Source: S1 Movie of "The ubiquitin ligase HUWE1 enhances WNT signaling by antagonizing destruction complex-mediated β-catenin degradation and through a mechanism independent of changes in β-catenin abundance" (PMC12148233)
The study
The authors use HAP1-7TGP cells, a near-haploid human cell line carrying a fluorescent WNT reporter, to test what the ubiquitin ligase HUWE1 does in WNT/beta-catenin signalling. Much of the work is done in cells lacking the kinase CSNK1A1, with or without HUWE1.

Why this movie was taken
It is part of a cell growth assay. It shows CSNK1A1 knockout cells that still have HUWE1, the reference line for a companion movie of cells lacking both genes. Cells were seeded in 6-well plates at 300,000 per well and imaged in an Incucyte live-cell system at 37 °C and 5% CO2. Single panel, phase contrast, no fluorescent marker shown. The caption lists frames at 0, 12, 24, 48, 72 and 96 h after seeding; the file has 7 frames, only about 4 distinct, so which time each frame shows is not certain. No clock or scale bar is visible in the frames seen.

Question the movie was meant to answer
How do the number, shape and arrangement of these cells change, if at all, over the days after seeding?

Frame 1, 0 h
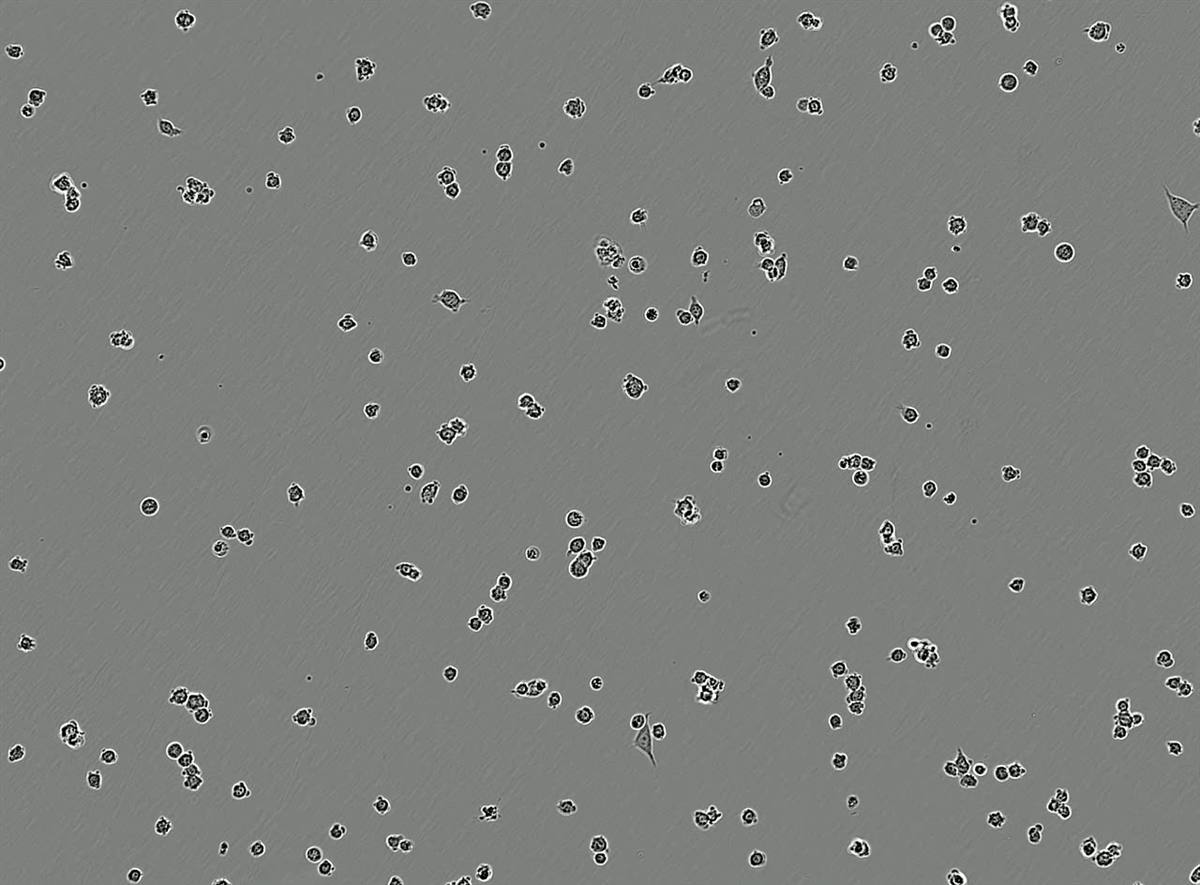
These are HAP1 cells, a near-haploid, adherent human line, here lacking the kinase CSNK1A1 but keeping HUWE1. Normally CSNK1A1 places the first phosphate on beta-catenin within the destruction complex; GSK3 adds more, and the marked protein is ubiquitinated and degraded. Without CSNK1A1, beta-catenin should escape destruction and drive WNT target genes with no WNT ligand present. This phase-contrast movie cannot show that signalling. It follows its possible consequences, attachment, spreading, division and survival, as the reference for cells that also lack HUWE1.

The population looks newly settled and barely attached. Nearly all cells are still rounded, their bright rims marking tall bodies with little adhesion to the plastic. Many have knobbly edges, probably blebs pushed out by a contractile cortex after detachment for seeding; some could be dying cells, which a single frame cannot exclude. A handful have already flattened into pointed, spindle or triangular shapes, so adhesion and actin-driven protrusion have begun in them. Cells sit singly or in clumps of two to about six, more likely from incomplete dissociation or chance contact than from colony growth this early. Most of the plastic is bare, leaving ample room for spreading and proliferation.

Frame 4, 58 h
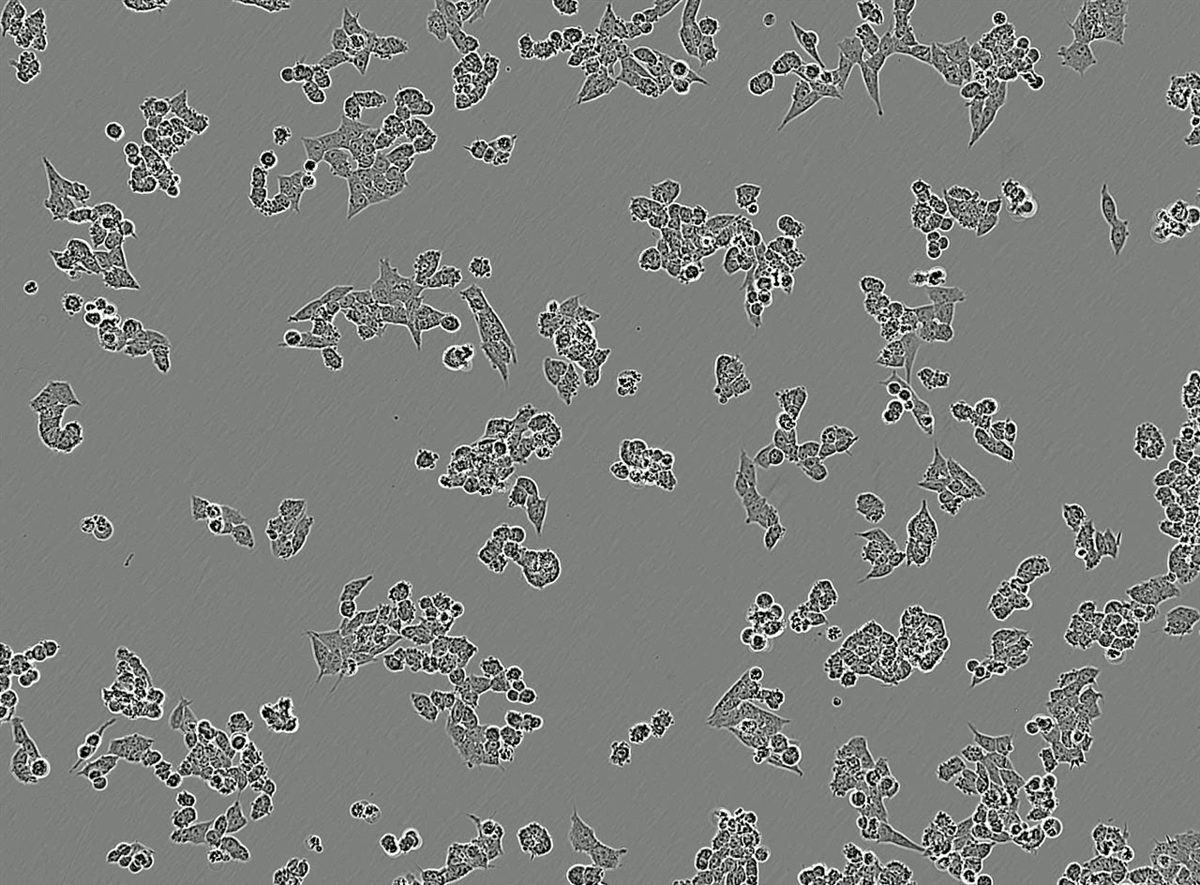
The cells have attached and proliferated, so losing CSNK1A1 does not stop this line from cycling. In the caption's order the pictures since the first are 12, 24 and 48 h, so this state is probably 48 h. Cell-covered area rose slowly at first, from about 6% of the field to 8% and 12.5%, as cells settled, spread and began forming small clusters, then more than doubled to 27%. Much of this is probably division: one clump of about four cells seems to become about six at 24 h and roughly a dozen now. Separate units fell from about 150 to 70, so islands also grew by meeting. Daughters probably stayed beside their mothers; individual divisions fall between pictures.

Spreading is uneven. Flat, angular cells with pointed protrusions became more common by 12 h and now often line island edges, showing firm adhesion to the plastic. Many others remain compact, bright-rimmed and heaped together, as if cell-cell cohesion outweighs substrate adhesion; cadherin-catenin junctions may contribute, but nothing here tests that. Isolated round cells could be mitotic or dying. Knobbly surfaces persist through 12 and 24 h into established islands, so recovery from detachment cannot be their only cause. Much plastic is still bare, so space is not yet limiting growth overall.

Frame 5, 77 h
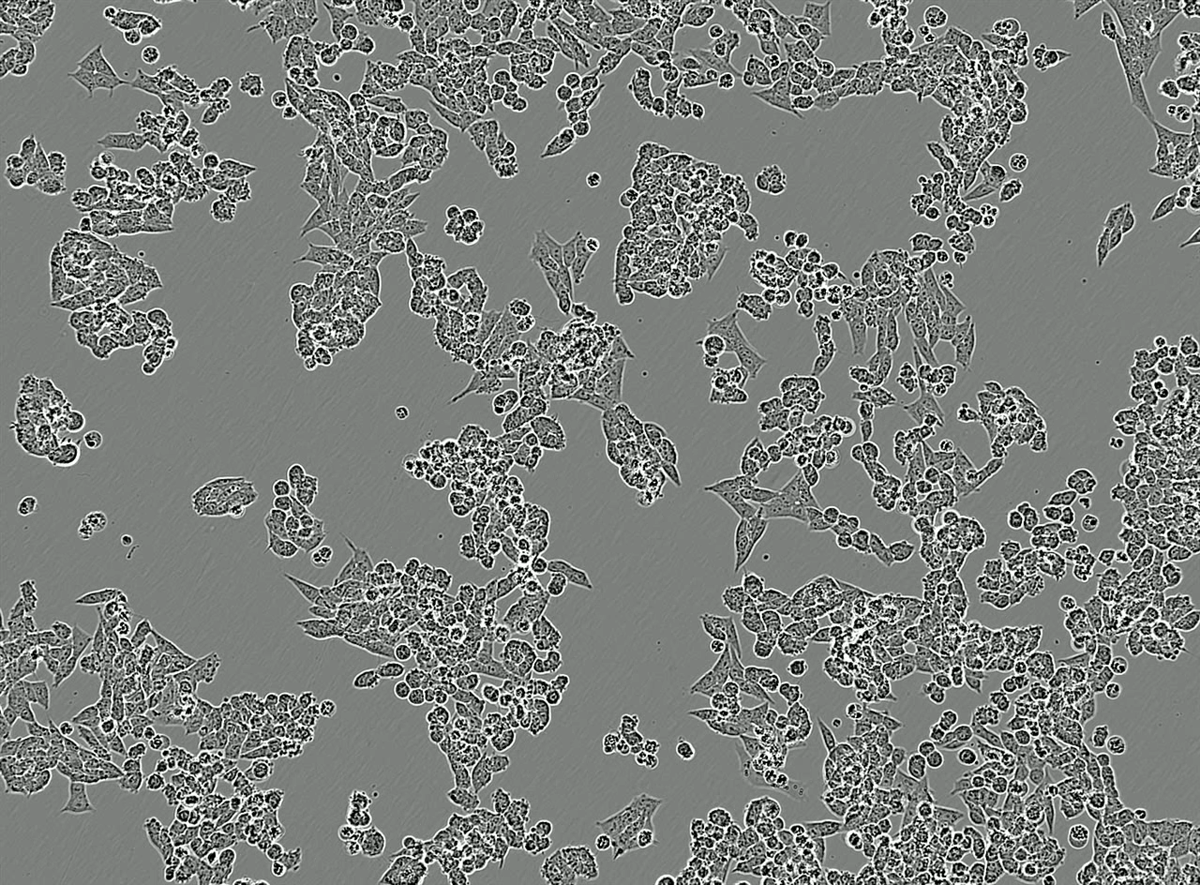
The CSNK1A1-deficient cells are still proliferating, and their islands are expanding into one another. Neighbouring islands now join as branching cords and broad patches, with about 70% of the cell-covered area in one connected network, against less than a tenth in the largest island before. Covered area has nearly doubled, from 27% to 51% of the field. Division is the likely main driver, with spreading and migration helping to bridge gaps. If this is the caption's 72 h picture, area doubled in about 26 h; cells that overlap or flatten make this an area rate, not a cell-cycle time.

Rounded or knobbly shape does not by itself mean the cells are failing. Where a compact clump of bright, round cells sat near the field's centre, there is now a larger island with flattened cells, one of them pointed, along its border. Nearby, three knobbly bodies have given way to a cluster of about ten, probably their progeny, although cells drifting in are possible. One isolated clump of two or three round bodies at the left has barely grown, so growth is uneven.

Island interiors are crowding and probably piling up, while edge cells flatten onto free plastic. Bare lanes remain, suggesting that daughters stay cohesive rather than dispersing.

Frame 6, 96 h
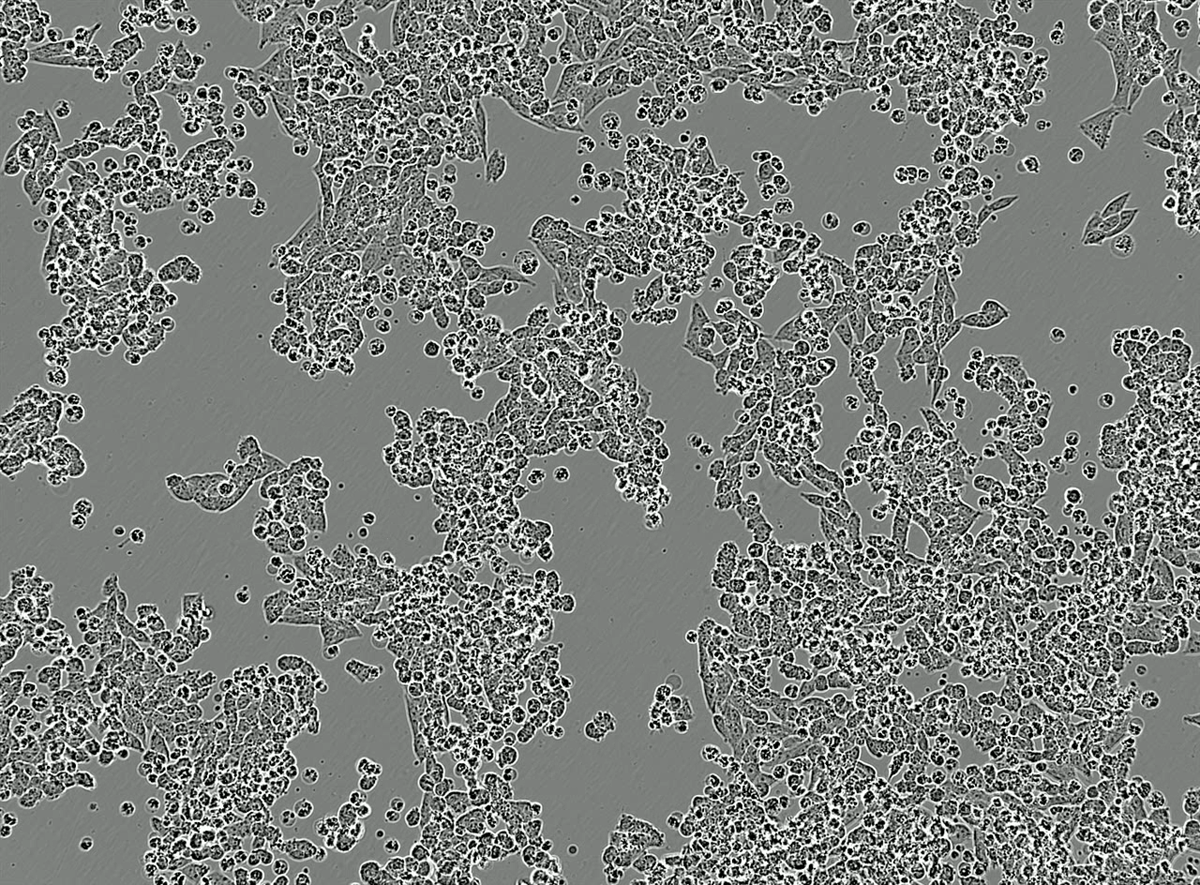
The CSNK1A1-deficient population is still growing, and it now packs and stacks as much as it spreads. In the lower right, separate cords and islands have fused into a nearly continuous sheet, with only small holes where bare lanes ran. Division probably supplies most of the added cells, while edge spreading and migration close the gaps; at mid-left, two separate clumps are now bridged. Covered area has risen less steeply than before, but piling hides cells, so this does not show slower cycling.

Within the sheet, flat cells lie among and apparently beneath bright, rounded ones. Crowding has not produced an even monolayer, consistent with strong cohesion or weak substrate adhesion. Wide lanes elsewhere remain open, so space is limiting only locally.

More single round cells and tiny particles sit in the gaps. Some cells are probably shedding or dying, though mitotic rounding is also possible; any such loss is outweighed by growth. HUWE1's contribution needs the companion movie.

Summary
HAP1 cells lacking CSNK1A1 but keeping HUWE1 attached, multiplied and built cohesive islands. CSNK1A1 normally starts the phosphorylation that sends beta-catenin for destruction. In earlier work its loss switched on the HAP1-7TGP reporter without WNT, and also losing HUWE1 cut that signal by 82–90% (PMC5257257); phase contrast shows neither.

The six distinct pictures fit the caption's 0, 12, 24, 48, 72 and 96 h, so the states labelled 58 and 77 h are most likely 48 and 72 h. At 0 h the cells were mostly rounded, single or in small clumps. By 12–24 h more had flattened and small clusters were forming. By 48 h islands held up to dozens of cells, flat and pointed ones often at their edges, many others compact and bright-rimmed. At 72 h islands joined into cords and patches. By 96 h they had fused locally into crowded, apparently piled sheets, although wide lanes stayed bare. Daughters probably stayed beside their mothers, held by cohesion that rivalled adhesion to the plastic. More loose round cells appeared late; some may be dying, but growth outweighed any loss.

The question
Cell number rises strongly: covered area goes from about 6% of the field to 8, 12.5, 27, 51 and 66%, slow at first, roughly doubling per day from 24 to 72 h, then rising less. Shape changes from mostly rounded to a lasting mixture of flat, angular cells and compact, rounded ones. Arrangement changes from scattered cells to cohesive, merging, locally stacked islands, not an even monolayer.

The movie answers the direction clearly but the rate only as area, because spreading and piling separate area from cell number. It shows that this line grows without CSNK1A1; without parental cells it cannot show what CSNK1A1 loss changed. In the companion movie, cells also lacking HUWE1 cover similar area to 72 h, then about 79% at 96 h as a visibly flatter, more even layer. One field each cannot separate a HUWE1 effect on growth from one on spreading, or from clonal variation.

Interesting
1. Flat and rounded cells coexist even within one island at 48–96 h. This could reflect position, cell-cycle stage or mixed ploidy, since HAP1 cultures become diploid and diploids are larger and flatter (PMC7673356). The coexistence is clear, its cause unknown. Single-cell tracking with a DNA-content marker, alongside parental HAP1, would separate these.

2. Knobbly cells persist from 0 h, through 12 and 24 h, into growing islands, so this surface need not mean death. It could reflect high cortical contractility or weak substrate adhesion. I am fairly sure of the persistence, but not of the mechanism. Myosin or ROCK inhibition, extracellular-matrix coating and a caspase reporter would test it.

3. Growth is uneven: a clump at the far left stays at about two or three round bodies from 48 to 96 h, while nearby islands expand; a similar small clump is already there at 12–24 h. It never visibly flattens and shifts position slightly, so it may be poorly anchored. It could be arrested, slow-cycling or losing daughters; drift and replacement are possible, so my confidence is moderate. Frequent imaging with a cell-cycle reporter, a WNT reporter readout and a death dye would distinguish these.

